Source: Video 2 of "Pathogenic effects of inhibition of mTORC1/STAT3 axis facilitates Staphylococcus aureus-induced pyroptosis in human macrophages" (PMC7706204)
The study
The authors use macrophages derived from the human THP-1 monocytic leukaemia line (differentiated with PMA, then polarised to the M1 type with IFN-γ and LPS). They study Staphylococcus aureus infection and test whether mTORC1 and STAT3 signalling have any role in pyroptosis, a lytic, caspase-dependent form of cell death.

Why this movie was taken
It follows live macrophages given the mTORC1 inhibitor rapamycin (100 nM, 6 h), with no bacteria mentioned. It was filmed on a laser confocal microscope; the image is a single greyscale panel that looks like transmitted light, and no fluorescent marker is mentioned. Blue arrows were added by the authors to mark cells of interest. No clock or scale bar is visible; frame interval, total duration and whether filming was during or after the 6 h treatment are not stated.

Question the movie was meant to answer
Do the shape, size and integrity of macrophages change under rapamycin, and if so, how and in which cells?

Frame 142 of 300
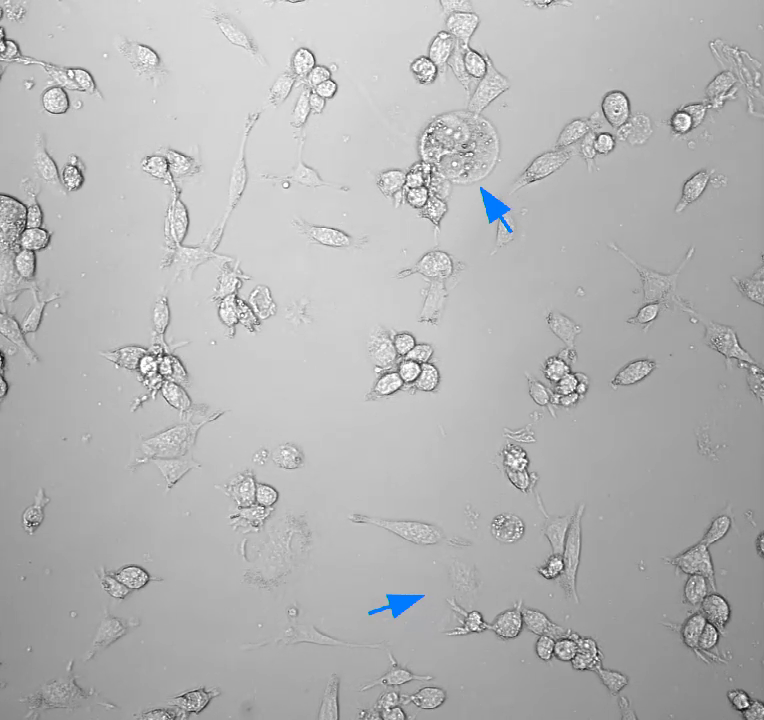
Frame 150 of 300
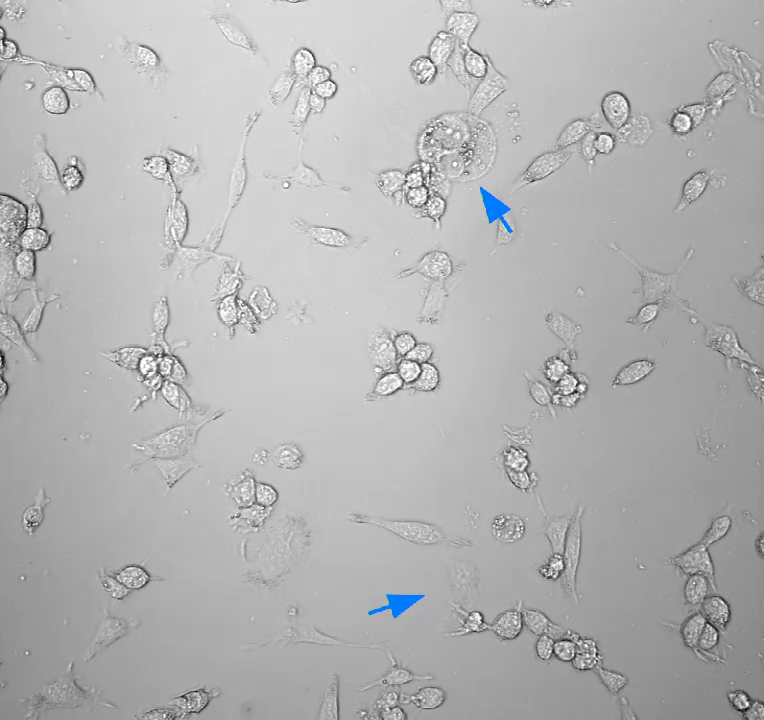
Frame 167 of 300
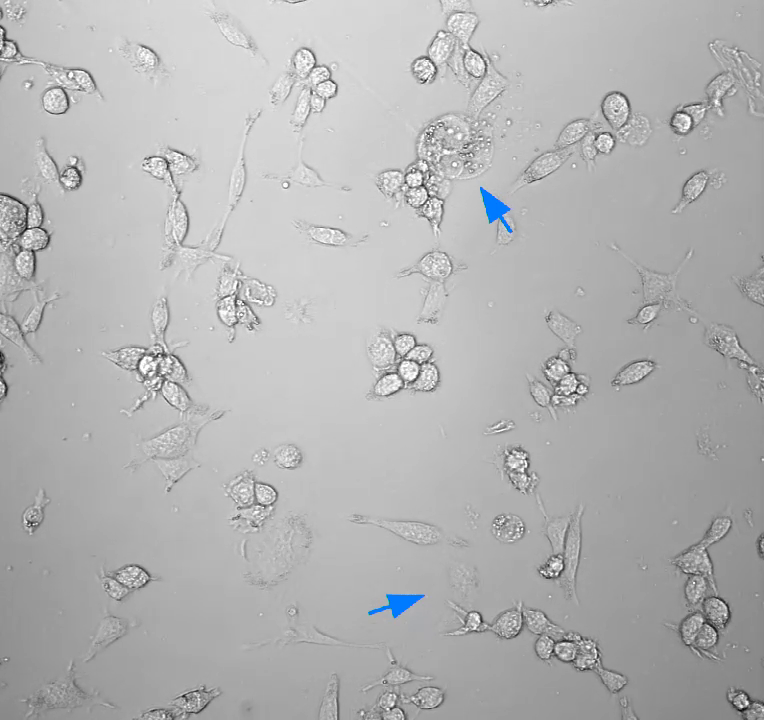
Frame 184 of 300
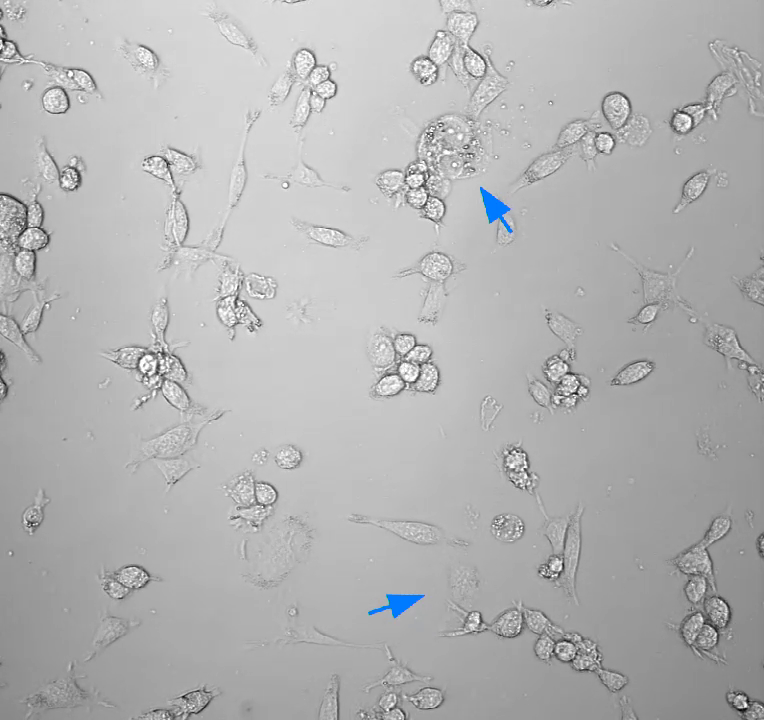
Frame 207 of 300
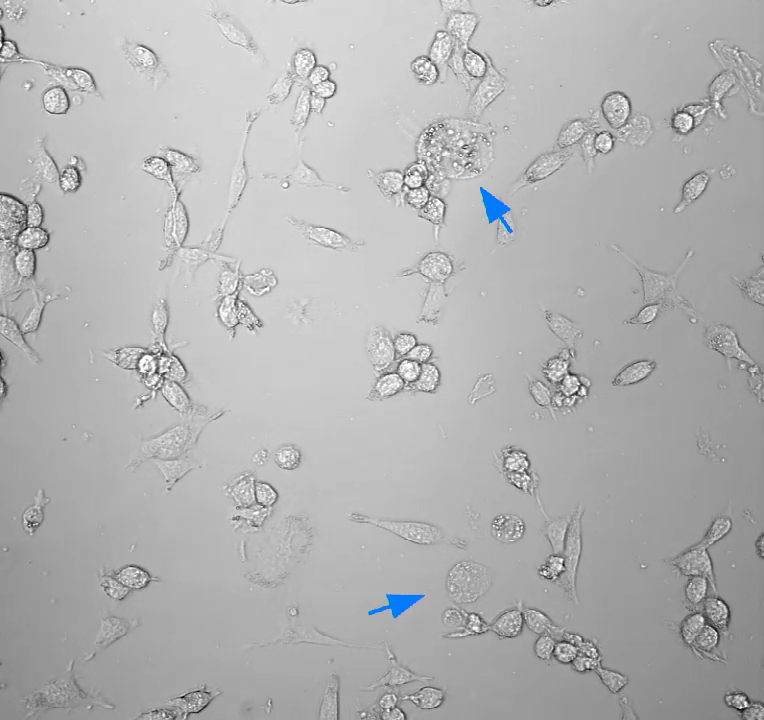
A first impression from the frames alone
Swollen macrophage has a sudden, one-sided, self-limited leak but keeps its envelope. The dome holds a long plateau (about frames 89-147). Its margin then steps inward by about 4-5 per cent within about two frames as granules appear outside the same margin. Granules peak near frame 172 and are mostly gone by about 209, while the dome loses only about a tenth of its radius and never collapses. Gasdermin pores are too small to pass organelles, so a local tear is the likely route. That the release ends while the envelope stands is not explained: the tear may reseal, be plugged by granules or simply run out of pressure. This separates swelling, rupture and end of release in one cell.

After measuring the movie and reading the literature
Swollen dying macrophage bursts locally, leaving its shell
In one dying, ballooned macrophage the rim jumps inward by about 2 pixels in one time step while granules spurt from one shoulder for a limited time and a shell is left behind; one cell in the paper's Stattic movie also spurts granules, but its movie stops before the release ends.

What cannot be tested comes first: there is no dye, membrane label, untreated movie or clock, so a hole, its closure, pyroptosis in these cells and any role of rapamycin are inferences.

The event itself is real, in one cell. The broad macrophage at the upper arrow loses its angular shape at about frame 42, inflates into a dome with several nuclei and reaches a plateau. In one time step (file frames 147 to 149; the file has only 122 distinct images) the readable right-hand margin moves inward by 1.9-2.6 px on about 37 px, while granules appear beyond the upper-right shoulder. An upper-left sector does not move (0.2 px). Stage shift is zero and control patches hold still, apart from one blank patch. The granule count beside the shoulder jumps from 2-7 to 13, peaks at 19, and the opposite field has no step; an empty-field control in an earlier counter did drift upward.

The reader's numbers need correcting. Retreat totals about 12-16% in readable sectors, and granules leave at a low rate until about frame 230-239, not 209.

Does the leak seal? The evidence leans weakly against it. The dome does not refill and its shoulder stays ragged. The dark fringe outside the rim disappears in one sector, but it was already fading before the burst, and in the adjacent sector the loss is partial and uneven; thinning could cause it. Run-down of pressure and loose granules is the favoured ending (about 55%), with plugging or resealing still open. 'Envelope kept' does not mean 'envelope sealed'.

The start repeats in one cell of one other movie. In Stattic Video 4 the arrowed swollen cell streams granules from one point from frames 274-277, with a 0.7-0.9 px step in three of four sectors. The movie ends before release does. Its swollen neighbour, the lower arrowed cell here and 14 other windows inspected by eye show no evident jet, so this is not the usual appearance of swollen cells in these films.

The paper already reports these cells as swelling and then lysing. Fig. 4, the figure of this experiment, gives no time course or granule release. The nearest opened paper, PMC6294780, describes swelling, sudden rupture and contraction in pyroptotic macrophages with organelle proteins outside; PMC10611922 finds organelles retained in corpses. What is left is a clear view of one-sided granule escape in two cells, and its end in one: a modest new example of a known kind.

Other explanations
1. Tear reseals (ESCRT or patch): about 15%. For: jet stops, outline persists. Against: no re-swelling and a lasting fringe loss in one sector, but a resealed yet gasdermin-leaky or thinned cell could look the same; not excluded.
2. Hole plugged by granules or cytoskeletal/nuclear remnants: about 25%. For: granules and debris sit at the shoulder at 204-239. Against: no plug seen directly.
3. Granules from the medium: under 5%. They appear beside this margin in the recoil step and the opposite field has no step; but sparse drifting debris exists and one empty-field count drifted up.
4. Focus, stage or compression jump: under 2%; a small global brightness change occurs at 148->149.
5. Breach placed by the neighbour process touching the dome at about -70 deg: possible, one cell, untested.
6. Necroptosis-like, drug or light-induced necrosis: not excluded. Large swelling resembles what one review assigns to necroptosis; single-cell work reports swelling in pyroptosis too.
(1 and 2 compete with run-down for how release ends; 3-6 concern other steps.)

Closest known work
Nearest: PMC6294780 (opened in passages). Single-cell imaging of pyroptotic macrophages: volume rises up to 50%, then sudden rupture and contraction; lysosomal cathepsin B and mitochondrial cytochrome c are found outside. Same: swell, sudden rupture, contraction, organellar content outside. Left as new: a visible one-sided escape of granule-sized bodies (2 cells) and its end with the shell standing (1 cell); not found in the passages read, but its supplemental movies were not seen.
PMC10611922 (opened): organelles retained in pyroptotic corpses, membrane architecture kept. Same: shell and most granules stay. Differs: no organelle exit in bulk over 3 h; here some granule-sized bodies leave.
PMC5752838 (review, opened): minimal swelling and flattening in pyroptosis, explosive rupture in necroptosis; differs from this dome.
PMC9754625, PMC10657445, PMC10987646, PMC11527205 (abstracts only): NINJ1 and membrane rupture, swelling or tension; a plausible mechanism, not tested here.

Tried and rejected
Drift, stage jump, splice and brightness change as causes of the step. Steepest-edge rim radius was reliable only from about -40 to +55 deg before granules crossed the edge; cross-correlation was used for the step. The strict granule counter was weak and its empty-field control drifted upward, so a second counter against a quiet-frame background was used; its own floor is 2-7. Dot counting in Video 4 has a background of 8-10 and rises late. My first statement that the whole free margin recoils was too wide (one upper-left sector did not move), and that the rim fringe 'never returns' held in one of two usable sectors; both are narrowed here. Literature searches found no closer paper on an imaged burst site.

